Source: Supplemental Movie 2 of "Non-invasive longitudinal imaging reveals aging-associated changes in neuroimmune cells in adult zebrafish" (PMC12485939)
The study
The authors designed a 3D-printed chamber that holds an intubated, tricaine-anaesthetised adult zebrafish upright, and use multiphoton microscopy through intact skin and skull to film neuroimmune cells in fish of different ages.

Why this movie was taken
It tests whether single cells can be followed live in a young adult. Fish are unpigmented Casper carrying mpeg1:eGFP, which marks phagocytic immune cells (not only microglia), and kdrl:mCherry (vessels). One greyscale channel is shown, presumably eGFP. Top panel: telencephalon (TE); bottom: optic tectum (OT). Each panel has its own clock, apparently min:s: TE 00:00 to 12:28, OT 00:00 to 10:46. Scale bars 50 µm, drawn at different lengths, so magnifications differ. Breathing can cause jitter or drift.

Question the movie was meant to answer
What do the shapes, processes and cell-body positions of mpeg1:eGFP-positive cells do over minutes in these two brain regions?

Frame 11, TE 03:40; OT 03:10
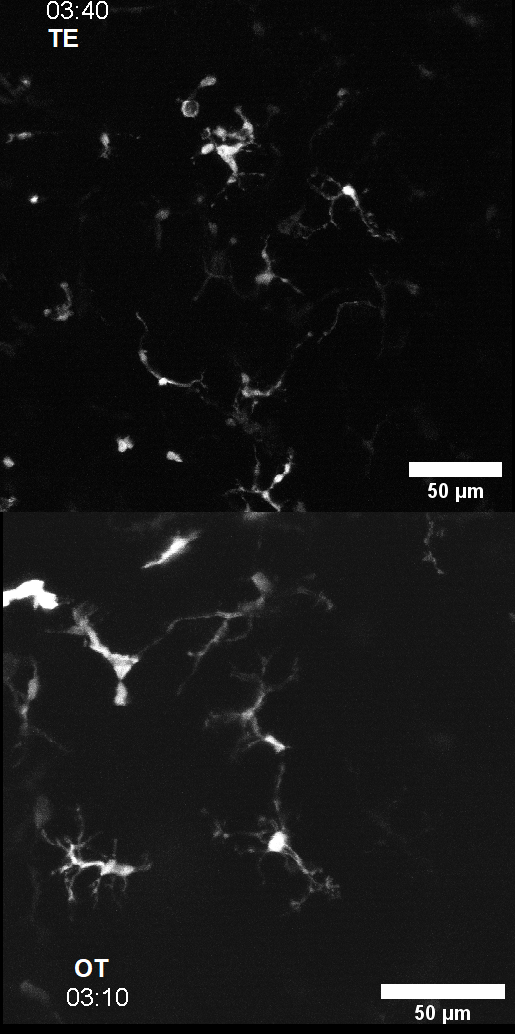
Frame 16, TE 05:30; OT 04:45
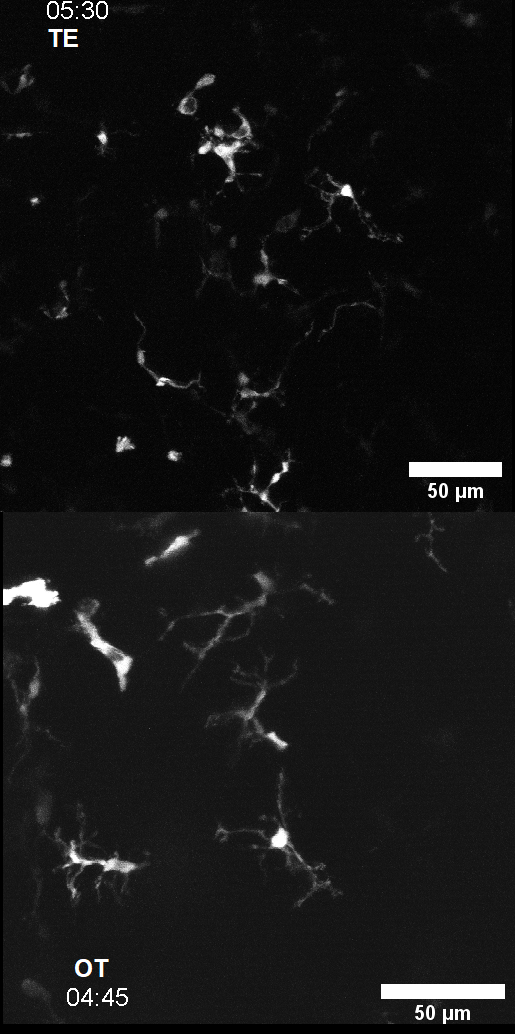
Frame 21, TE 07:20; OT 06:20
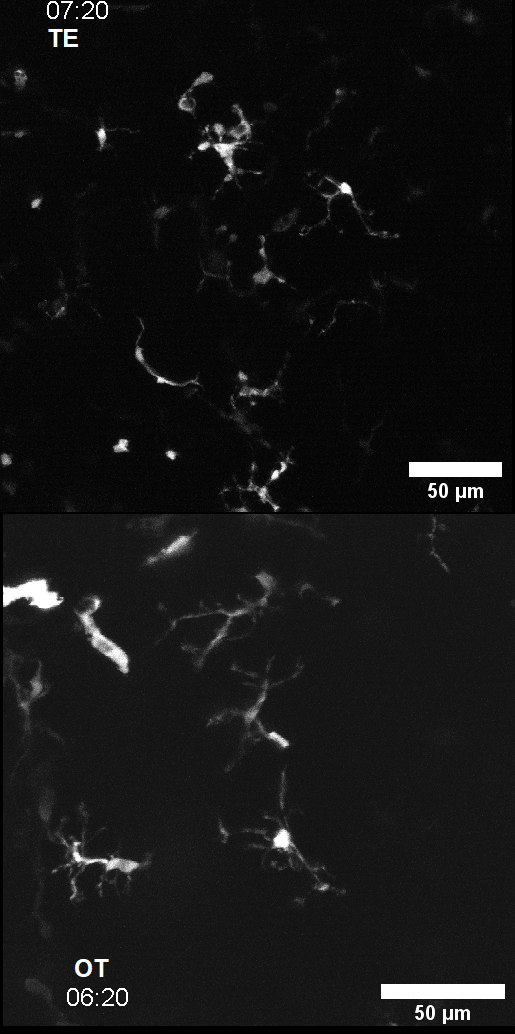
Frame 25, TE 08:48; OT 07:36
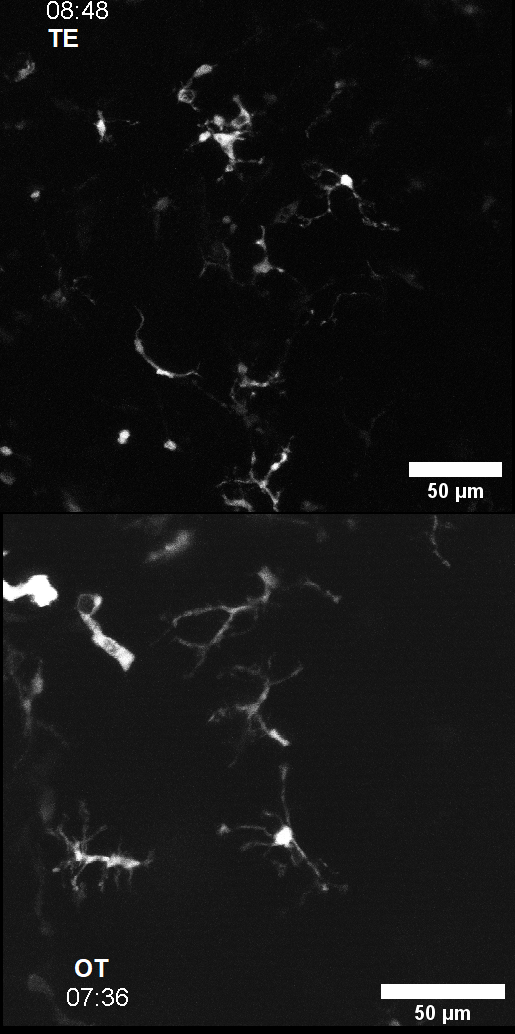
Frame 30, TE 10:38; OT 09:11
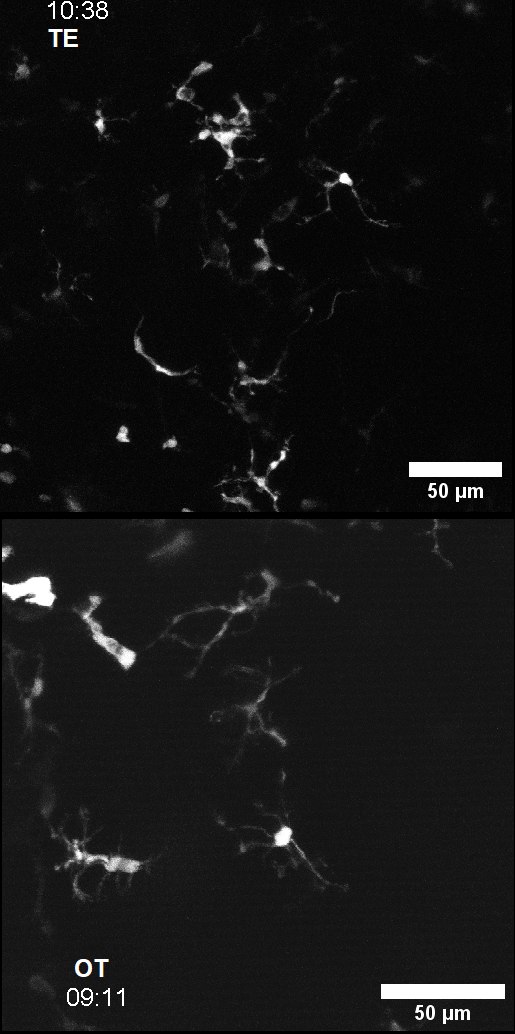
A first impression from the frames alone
A process leaves a neighbour, then regrows across the same gap to the same end of that cell. Seen: the link opens by 03:48, the process tip is well short by 04:45, a faint thread reappears by 07:36, spans the gap by about 08:14 to 08:33, and thickens to 10:46. The receiving end becomes an angular foot with a corner pointing along the process. Inference: the cells may resample a remembered or marked site, or a tether below detection may have guided regrowth and put tension on the foot.

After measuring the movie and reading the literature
Immune cell arm breaks contact, then regains it
In one pair of immune cells in the brain of a living adult zebrafish, the thin arm that seemed to join them was lost as one cell shortened, and about four minutes later an arm reappeared along almost the same line to the same end of that cell; whether the membranes truly touched cannot be told from this movie.

What cannot be tested comes first. The movie appears to be a single projected view in one colour, so true contact, depth and which cell made the new thread are open. There is one event in one pair in one fish, so no claim about site memory can be tested.

What is seen: in the optic tectum a branched mpeg1-positive cell is joined, in projection, to a bright triangular neighbour. After drift correction the link's contrast fell 19, 12, 10, 8 in frames 11-14 and then to 1.35 in frame 15: it was lost between 04:07 and 04:26. Beforehand the neighbour's corner had withdrawn ~11 µm along the link while still joined. So the neighbour shortened before the process withdrew. A gap of up to ~14 µm followed. A thread reappeared at 07:36, reached the foot by 08:14 and thickened, within ~1 µm of the old line.

Hidden tether: averaged gap frames gave 0.45 on the link bearing against 0.06 +/- 0.24 elsewhere; visible threads give 7-8. A lasting thread above about a tenth of the original is excluded; a finer one is not, and frame 16 holds a transient residue.

Focus: across the loss 7 of 8 reference regions changed by 9% or less; the eighth, a reshaping branch of the same cell, rose 34%. Across the return 4 of 8 changed by more than 20%. Focus therefore does not explain the loss well but may have helped the return. The return was also uneven: the tip reached out, fell back in frame 23 and went out again; in frame 26 the far piece was brighter than its base, and from then the lower branch shared the junction. I favour real retraction and regrowth, at about 65%, with focus at 20%.

The first reader's inferences are not established. Memory is unnecessary, because a stub stayed aimed at a broad foot and the contact corner had already moved ~11 µm. The angular foot precedes the return; only the late cone, narrowing from ~14 to ~9 µm, fits a pull.

The source paper traces another tectal cell, shows the tectum over weeks and a different touching pair in an aged fish. That pair stayed joined in Movie 4 frames viewed, so repeat is 0 of 1 and weakly informative. Nearest opened work: microglia connect, then disconnect in fibril-injected mouse brain. What is left as new is one undisturbed adult-fish example of loss and return along one line, ordinary in kind.

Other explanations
(1) Focus or tilt, mainly for the return (about 20%). For: between frames 22-24 and 27-29 the top cell changed -24%, lower-right cell -23%, lower branch -25%, bottom soma region +37%; in frame 26 the distal piece appears brighter than its base. Against: the upper trunk, rod cell and two left regions changed by only -1% to +8%; the stub tip advances, retreats and advances in 20-25; the loss has no general step (7 of 8 regions within 9%).
(2) Thread below detection guided the return (about 7%). Against: no excess on the link line in averaged frames while visible threads give 7-8. A thread under ~10% of the old contrast is not excluded; residue in frame 16 only.
(3) Marked or remembered site (about 3%). For: return within ~1 µm of the old line. Against: the contact corner moved ~11 µm before the break; the foot is a broad target straight ahead of a stub already aimed at it; one event gives no statistics.
(4) The lower branch of the same cell, or the foot, contributes the new thread (about 5%). For: shared junction from frame 26 and bright distal piece. Against: in frames 20-25 the thread lies on the upper stub.
(5) Overlap at different depths without contact: cannot be excluded and is compatible with each reading above; the late cone favours contact but does not prove it.

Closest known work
Nearest: PMC8527836 (opened, passages): two-photon imaging in living mouse brain; microglia extend to neighbours, connect, then disconnect and retract after passing alpha-synuclein. Same: link between microglia, then retraction. Differs: injected fibrils; no return to the same neighbour in the passages read. Left as new: one undisturbed adult-fish pair whose link reappears along the same line after ~4 min.
PMC12485939 (source, opened): same movie, general process turnover, a different contact pair in an aged fish. PMC8608893 (opened, passages): mouse retina explant; processes extend and retract, contact repulsion between microglia proposed; predicts withdrawal, not return. PMC6855094 (opened, passages): larval zebrafish microglia with constantly moving branches and nearly immobile bodies; no neighbour re-contact in passages read. PMC7982483 (review, opened, passages): extension and retraction is standard. Search covered open papers by title and abstract only.

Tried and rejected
Simple threshold for tip position gave false gaps for faint threads (frames 14, 25-27), replaced by ridge contrast. Averaging frames 17-24 gave a link excess of 0.76 (control SD 0.10), but includes the moving tip; even by bearing from the foot the 17-24 average is 0.58 against a control maximum of 0.43. Without tip frames the excess vanishes (0.45, control max 0.62). My earlier wording that the return advanced smoothly from stub to foot was dropped: the tip fell back in 23 and the frame 26 base is weak. My earlier wording that no reference structure stepped at the loss was narrowed to 7 of 8. An angular foot as a sign of renewed tension was rejected: it is present before the return. Return-site statistics not possible with one event. First registration attempt failed on a function argument.

